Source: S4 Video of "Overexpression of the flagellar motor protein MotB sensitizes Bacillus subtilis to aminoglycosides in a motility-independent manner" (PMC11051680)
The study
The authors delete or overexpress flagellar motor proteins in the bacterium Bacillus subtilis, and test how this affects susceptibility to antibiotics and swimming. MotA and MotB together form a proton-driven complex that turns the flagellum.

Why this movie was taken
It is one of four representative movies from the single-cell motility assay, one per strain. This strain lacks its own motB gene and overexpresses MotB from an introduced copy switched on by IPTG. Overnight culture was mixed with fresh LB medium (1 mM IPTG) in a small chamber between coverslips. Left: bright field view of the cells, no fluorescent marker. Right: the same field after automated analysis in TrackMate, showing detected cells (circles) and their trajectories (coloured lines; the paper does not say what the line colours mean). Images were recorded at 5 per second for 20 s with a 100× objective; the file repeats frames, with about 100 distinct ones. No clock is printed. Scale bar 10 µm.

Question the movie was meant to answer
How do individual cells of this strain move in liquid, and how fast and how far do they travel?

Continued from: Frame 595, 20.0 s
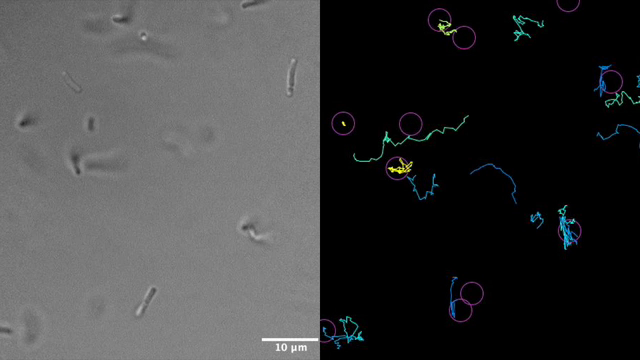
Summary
In *B. subtilis*, MotA–MotB stators use proton entry to push on the flagellar rotor, and the helical filaments turn that torque into thrust. In this strain all MotB comes from the IPTG-induced copy, so self-propelled cells would point to working stators built from that copy.

Most cells only turned, tilted or changed depth, as suspended passive rods do. A minority probably swam in bouts. The most mobile rod averaged about 3 µm/s until roughly 4.8 s, stalled to 8.5 s, moved again at 2–3 µm/s until about 11.1 s, paused, then blurred by 13.5 s. A second, longer rod followed a smooth arc. Its track ends near 5.5 s, but its blurred body kept swimming along its own axis until about 7.7 s. Later bouts came from a small rod that moved out and back (about 9–16 s), the long rod's upper neighbour (12–14 s) and the upper-left rod (16–19 s). These cells moved in different directions, while one presumably attached cell stayed fixed, so common flow or stage drift is an unlikely cause.

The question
Cells that probably swam did so slowly and intermittently, at about 2–4 µm/s. The most mobile rod covered roughly 20 µm net in about 12.5 s (compare 0.0, 3.8, 8.5 and 12.5 s). The arc-following rod covered about 15 µm net in 8.4 s, more than its drawn track shows. Most others stayed within a few micrometres.

The paper's companion recordings help to interpret this. In the motB-deletion strain with empty vector, none of 38 followed cells moved more than 3.4 µm in 2 s; here at least five did, judged by their bodies. That supports propulsion that depends on restored MotB. The wild-type recording also shows only slow bouts, up to about 4.4 µm in 1 s, so these cells are not obviously slower than wild type in this assay. It is one field per strain, so the degree of rescue stays uncertain.

Distances are minimum estimates, because travel through the depth is hidden. Detections miss blurred swimmers or jump along cells, which distorts some paths.

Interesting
The mobile rod swung end over end, by roughly 90° every 0.8 s, during its first bout. This stopped when travel stopped, and in the deletion strain rods seen flat turned more than 60° in 0.8 s in about 1% of cases. Motor torque on a poorly bundled set of flagella could do this. During its second bout it travelled for about 2 s without reversing its lean, so the link is not strict. I am fairly sure of the pattern and unsure of the mechanism. Labelled flagellin and fast three-dimensional tracking would show it.

Thrust stops and returns within one cell: a stall of over 3 s is followed by similar speed. Stators might disengage and re-engage, or filaments might lose coordination. I am moderately sure of the pauses and unsure of the cause. Fluorescent MotB with tethered-cell rotation records, across IPTG doses, would test this.

Cells differ strongly. Length alone does not explain it, since the arc-following swimmer is about 7–8 µm long and may be two joined cells. In other work, *B. subtilis* populations mix motile cells with sessile chains under σD control (PMC13277317), and overnight growth may also reduce motility. A σD reporter, flagellin staining and per-cell MotB levels, with a proton uncoupler to define passive motion, would separate these explanations.

